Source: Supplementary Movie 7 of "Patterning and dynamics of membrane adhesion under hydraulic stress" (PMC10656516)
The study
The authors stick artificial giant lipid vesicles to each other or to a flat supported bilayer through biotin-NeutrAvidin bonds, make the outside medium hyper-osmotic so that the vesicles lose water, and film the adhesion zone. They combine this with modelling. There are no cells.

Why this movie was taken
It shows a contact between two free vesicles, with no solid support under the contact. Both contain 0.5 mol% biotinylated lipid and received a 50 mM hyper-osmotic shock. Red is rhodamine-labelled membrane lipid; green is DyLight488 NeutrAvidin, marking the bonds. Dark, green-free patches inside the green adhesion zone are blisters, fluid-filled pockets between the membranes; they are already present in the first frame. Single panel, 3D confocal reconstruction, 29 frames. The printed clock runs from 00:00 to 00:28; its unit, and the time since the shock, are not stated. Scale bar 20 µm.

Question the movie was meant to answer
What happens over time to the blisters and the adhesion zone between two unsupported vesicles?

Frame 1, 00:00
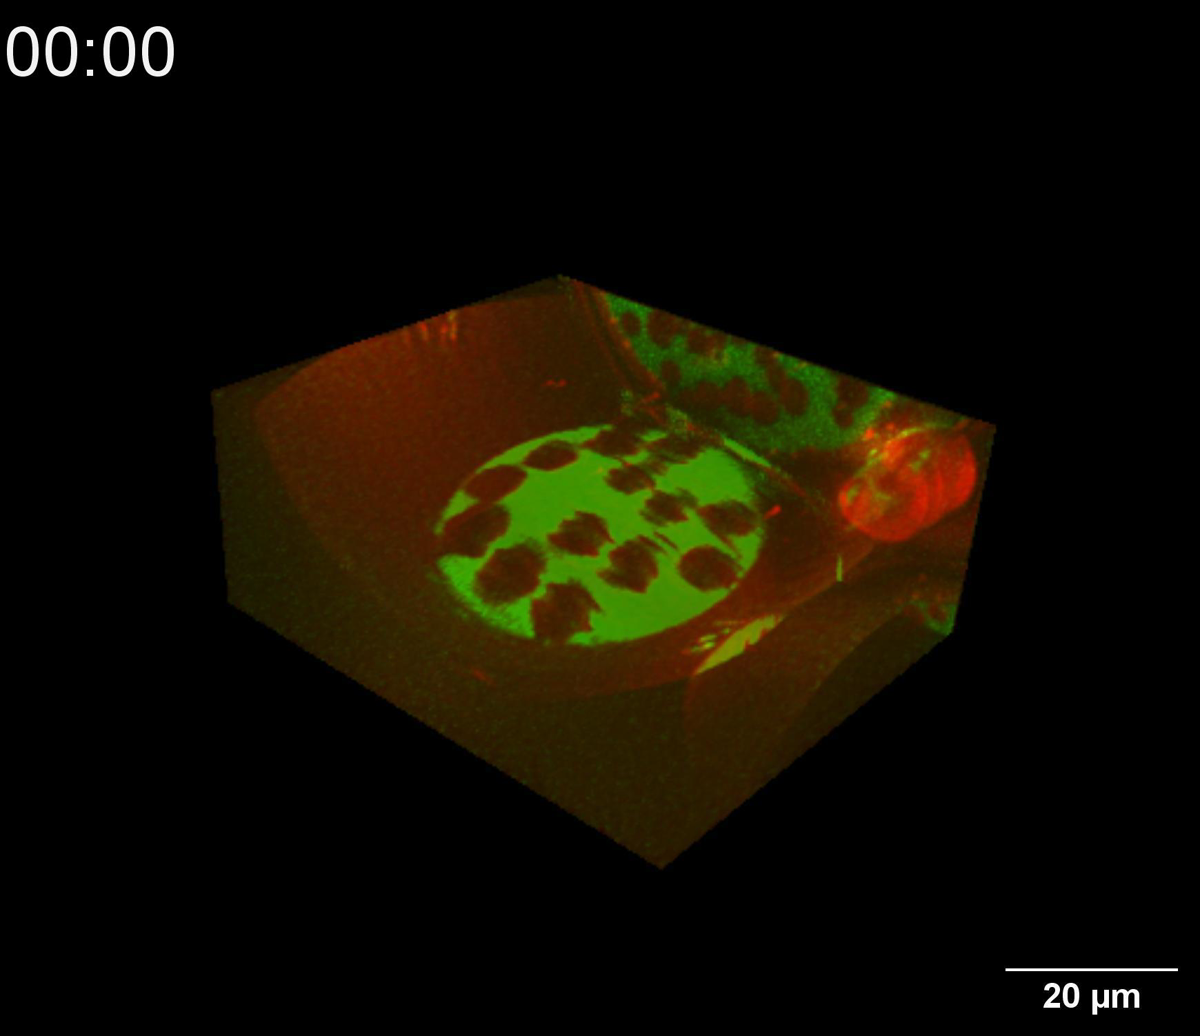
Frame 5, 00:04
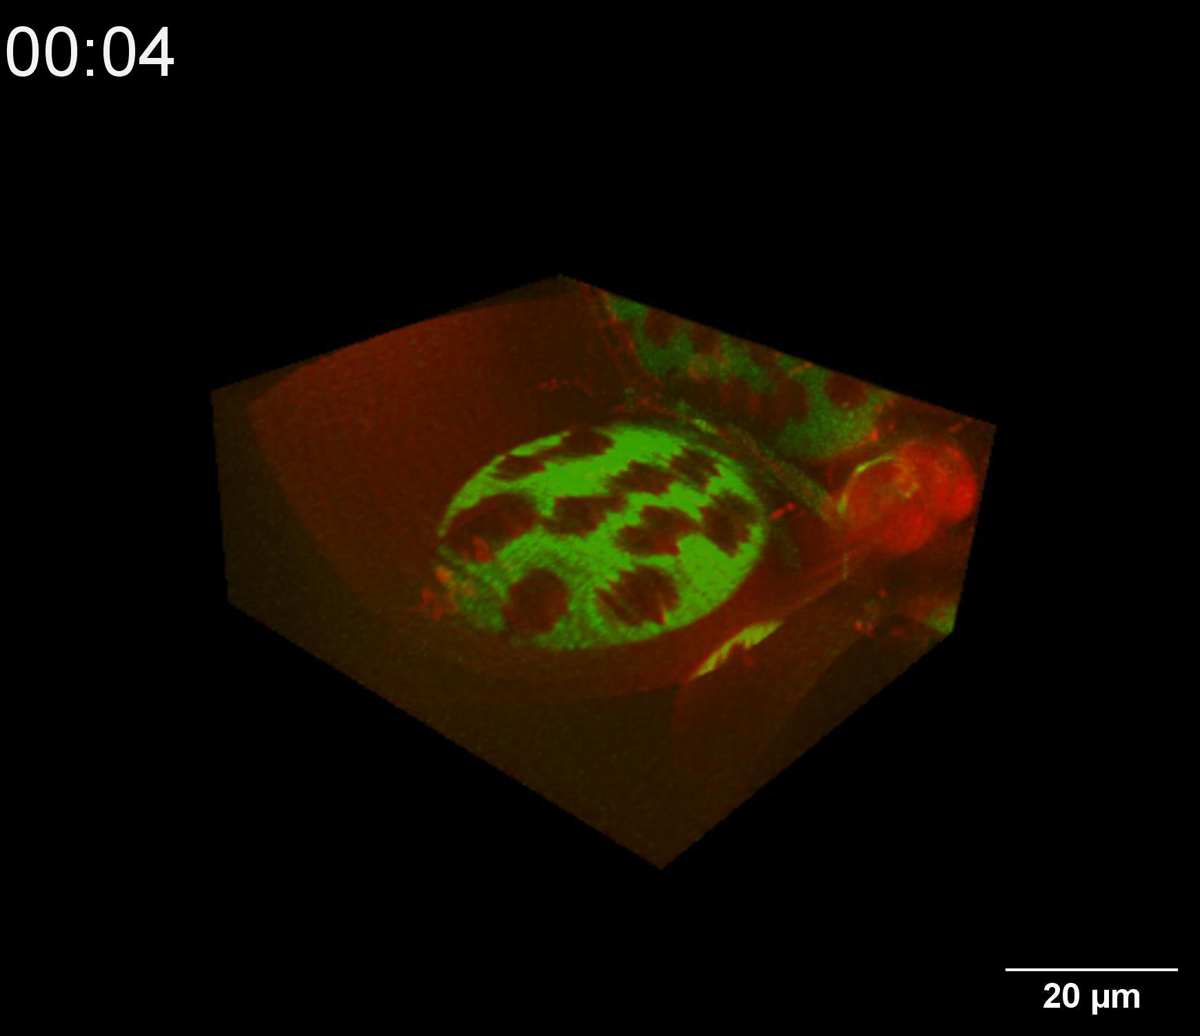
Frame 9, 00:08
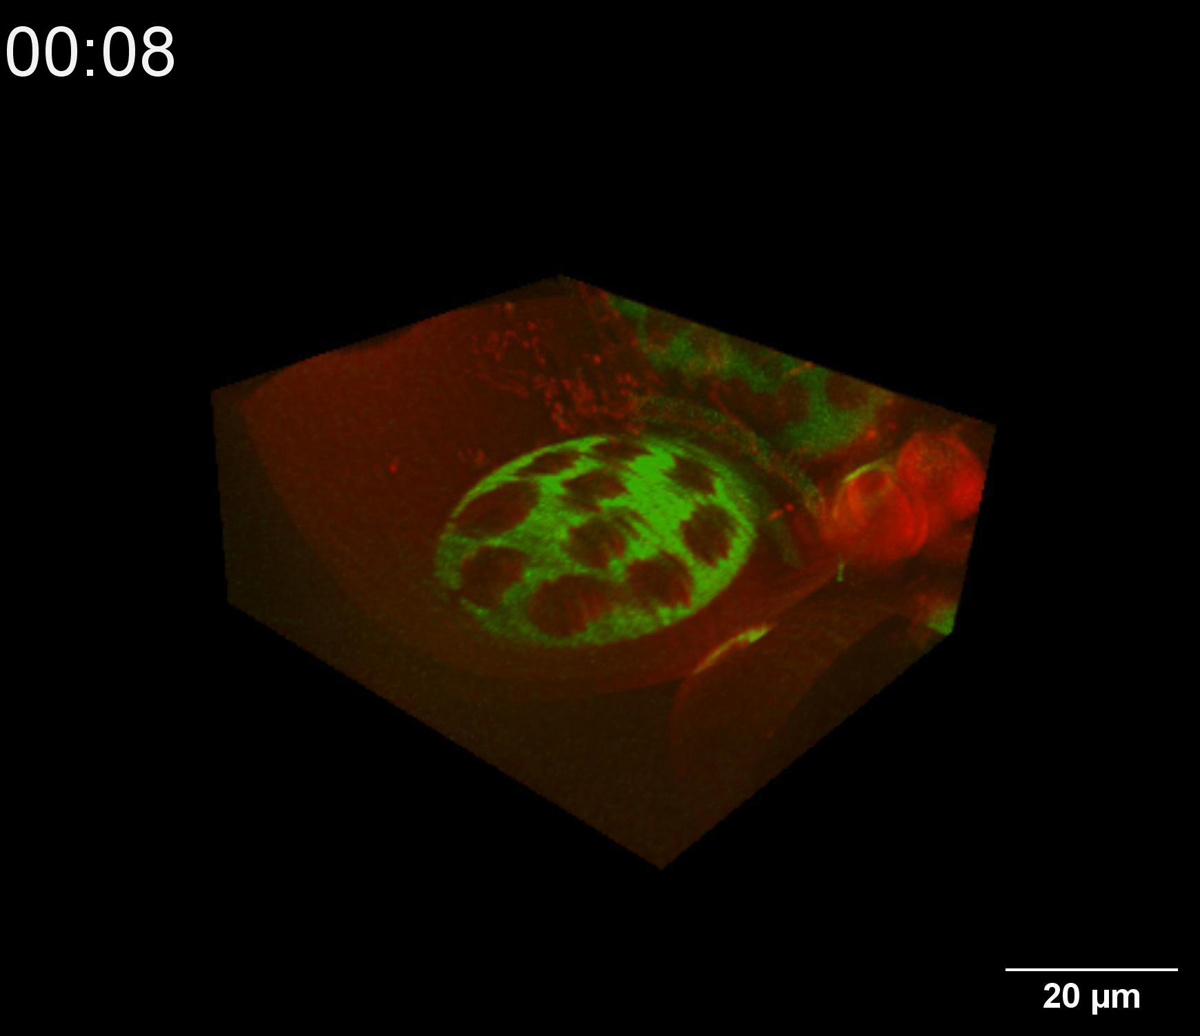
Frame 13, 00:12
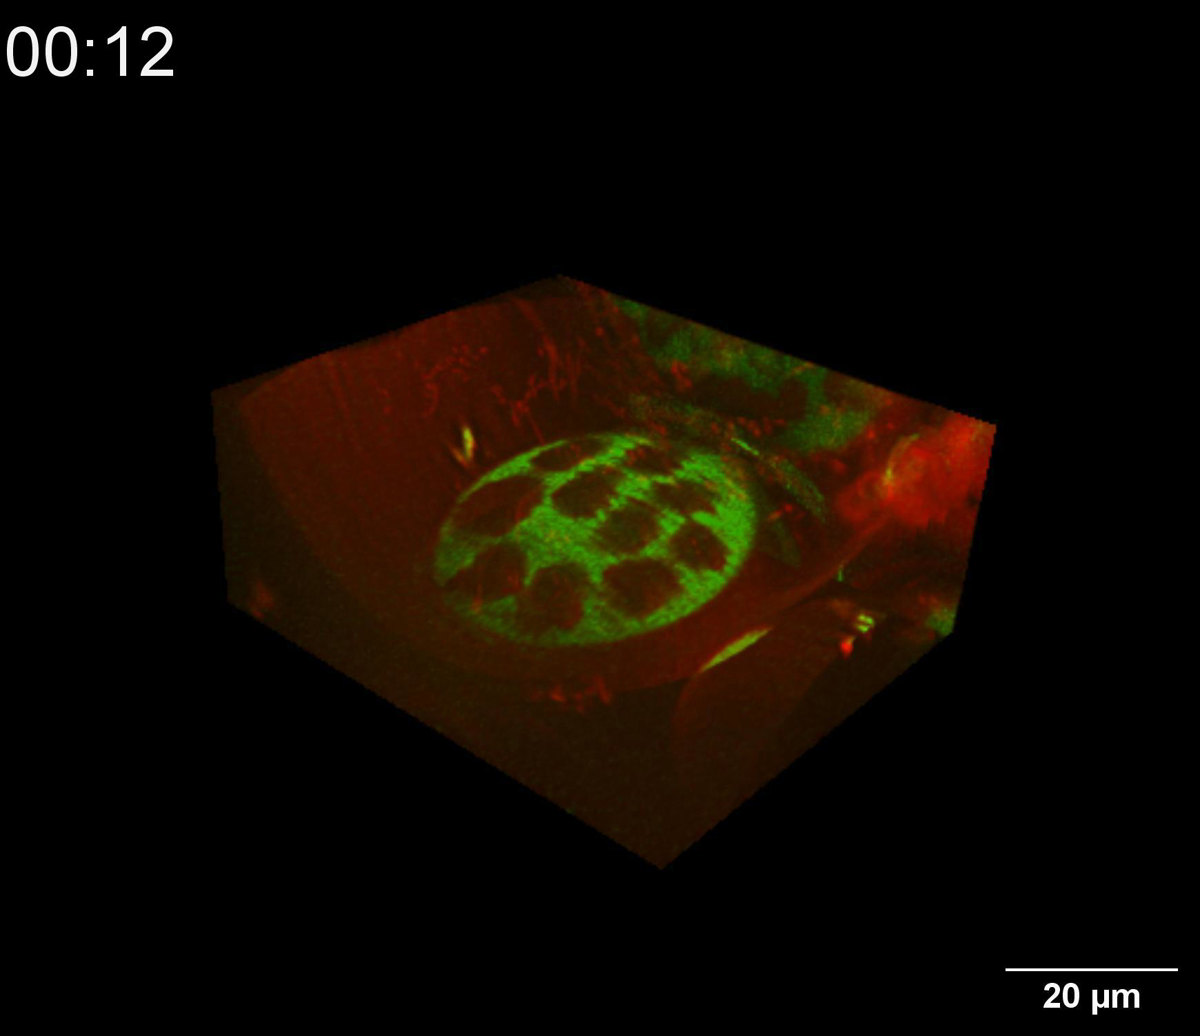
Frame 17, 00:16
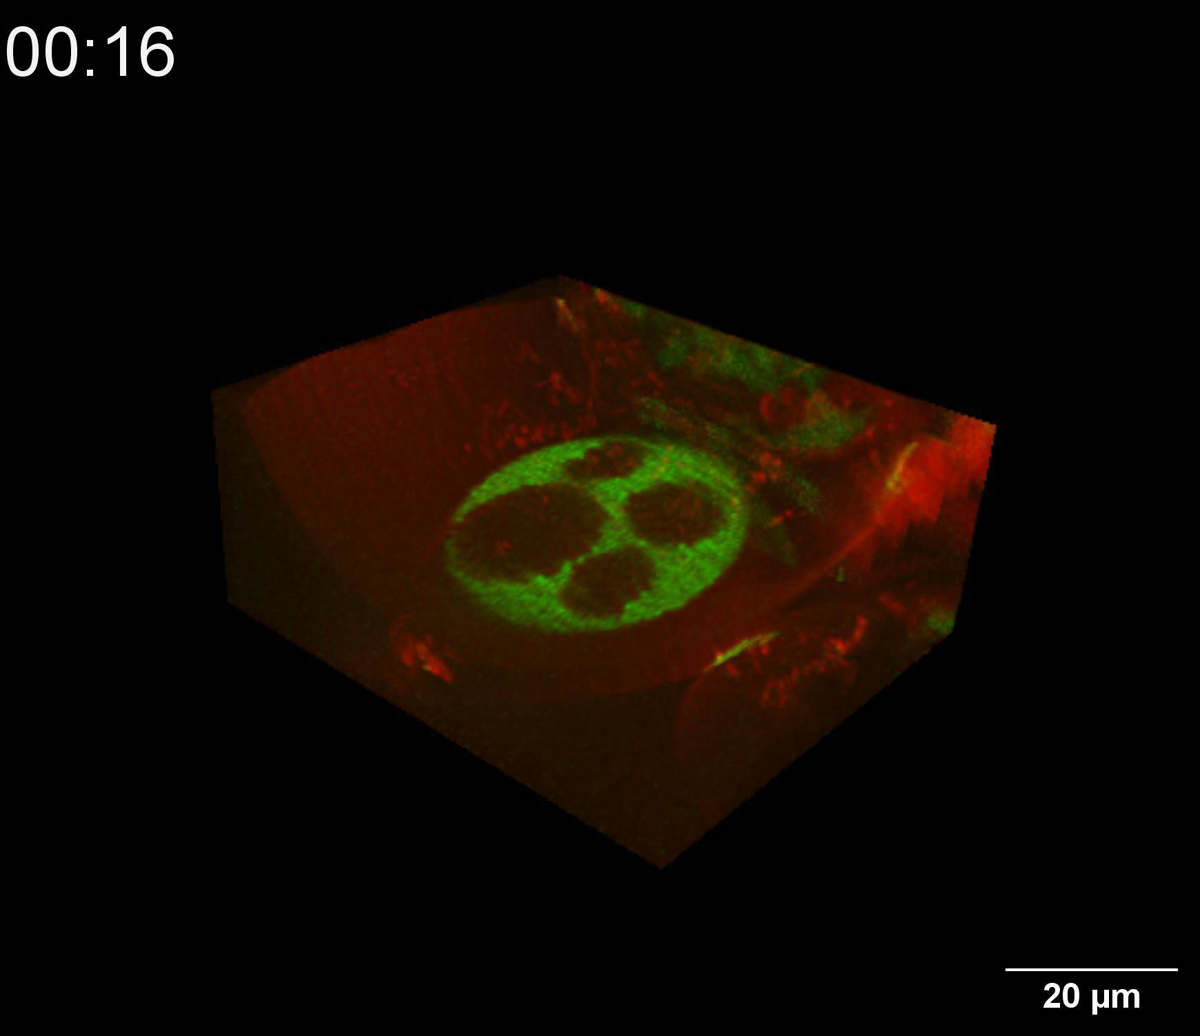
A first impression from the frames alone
Mobile pockets do not merge for a long time, then collapse in an accelerating cascade. Seen: about ten to twelve pockets shift and rearrange from frame 1 to 13 with little loss. They then go roughly 10, 9, 7, 5, 4, 1 by frame 18. Mobile pockets that meet often should merge throughout if rupture of the bonded strip were easy. Inference: a barrier (bond-rich strips, short-range repulsion or membrane tension) holds until a slowly changing quantity crosses a threshold, and each merger then makes the next easier. The background does not explain the delay. A purely random waiting time in one contact is also possible.

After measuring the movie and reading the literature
In one contact, water pockets merged late
In one contact between two glued lipid vesicles, ten moving water pockets showed no net loss for about 160 seconds and then became one within about 100 seconds.

No second contact confirms this result. In the one fully visible contact of this movie, fluid pockets between two vesicles merged late and in a burst. Of the three vesicle-vesicle contacts I could see, only this one did so; the other two were cropped or under different conditions and judged by eye.

The observation itself is sound. Eye counts and segmentation agree in 17 of 18 frames. The number goes from 13 to 10 in five frames, stays at 10 to frame 13, then runs 9, 7, 5, 4, 1. Matching to Fig. 4e gives 20 s per frame: about 160 s without net loss, then about 100 s of collapse. An even rate of loss would give this with P between 0.0002 and 0.015, depending on how strictly the choice of window after the fact is counted.

The first reader's interpretation is partly supported. During the plateau pockets keep moving, swell and slow down. Simulated discs with similar motion that merge at first touch lose half their number in one frame, so touching was probably not enough. No constant chance of merging per contact, even with the measured crowding, gave both the plateau and the collapse in any of 20 settings. The chance must rise at least about twofold, more likely near tenfold. The simulation ignores drag between pockets, and in three plateau frames no two pockets touch, so real encounters may be rarer than it assumes.

The trigger is unknown. Crowding rises before onset, but the first two frames were just as rich in close pairs and lost few pockets. Loss of membrane tension is about as plausible; red specks rise before the cascade but fall again on the vesicle wall, and tension was not measured. Faster motion is excluded, since motion slows.

The final pocket covers nearly the area of the ten together, about twice what fixed-shape, volume-conserving lenses would cover. Footprint then shrinks by another 12% in one frame, and pocket height was not measured, so flattening is only a lead.

The paper reports mobility and rapid coalescence, and Fig. 4e shows the beginning and end of this contact but skips the plateau. I read the supplements by word search only and did not view the other figures. The nearest opened work, DNA tiles blocking the merging of lipid domains, shows a barrier of the same general kind. What is left as new is a counted delay and late burst for unsupported adhesion blisters, in one contact. Many pairs filmed faster would decide whether it is general.

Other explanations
1. Random waiting at constant rate. Against: P 0.0002-0.015 depending on how post hoc the test is. For: n=1 and the other two vesicle-vesicle contacts lack the pattern. 0.2.
2. Tension loss as vesicles go slack. For: the paper describes tension loss and fluctuations in its b-NAV systems; red specks reach 0.3-0.5% of the vesicle wall in frames 10-12 and 0.6-2.2% inside blisters in frames 16-18. Against: wall specks drop to 0.01-0.14% in frames 13-18 and may be debris; tension not measured. As main trigger 0.3.
3. A common clock or light damage acting on all contacts. Against: the second contact does not cascade then, but it is cropped and was not counted. 0.1.
4. Blisters emptying outside rather than merging. Against: total footprint 25,818 px at frame 13 and 23,829 at frame 18; the authors mark one coalescence. For: footprint dips to 22,053 at frame 17 and is 20,890 at frame 19, so some discharge is possible. 0.1 as main route.
5. Hidden mergers balanced by new blisters. No newborn-size blister was noticed, but 20 s sampling leaves identities uncertain. 0.07.
6. Drag between approaching blisters keeps them from touching. Not modelled; explains delay but not the cascade. Open.

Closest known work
Nearest opened besides the source: PMC10214452. DNA-origami tiles at the edges of lipid domains on vesicles block coalescence sterically for hours, and deactivating them triggers coarsening. Same: mobile membrane domains kept apart by a barrier, then released. Differs: lipid domains on one membrane, engineered tiles, external trigger.
Source PMC10656516 (opened): same contact, mobility and coalescence reported, with start and end frames shown.
PMC8445475 (abstract opening only): many microlumens coarsen by fluid exchange; no merging barrier in what I read.
PMC10608175 (abstract opening only): theory of peptides raising the lipid-domain fusion barrier.
Left as new: the counted delay and late acceleration for unsupported adhesion blisters, in one contact. Slow merging of dimpled membrane domains is recalled from memory and was not retrieved.

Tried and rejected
Two early segmentations missed edge blisters; their numbers are not used. Death-process models with rate constant or falling with count were rejected; one rising as 1/N^2 gave both features in 9% of runs, which only restates acceleration. Tracking single blisters at 20 s is ambiguous, so step sizes come from nearest assignment. Pairwise area sums before and after mergers were withdrawn, since matching equal sums without identities proves nothing. Faster motion as trigger was rejected: steps fall from 0.12-0.25 (frames 5-10) to 0.08-0.11 R (frames 10-13). The fixed reference streak fades out, so strip bond density was not recovered. Movie 8 and the second contact were judged by eye only.

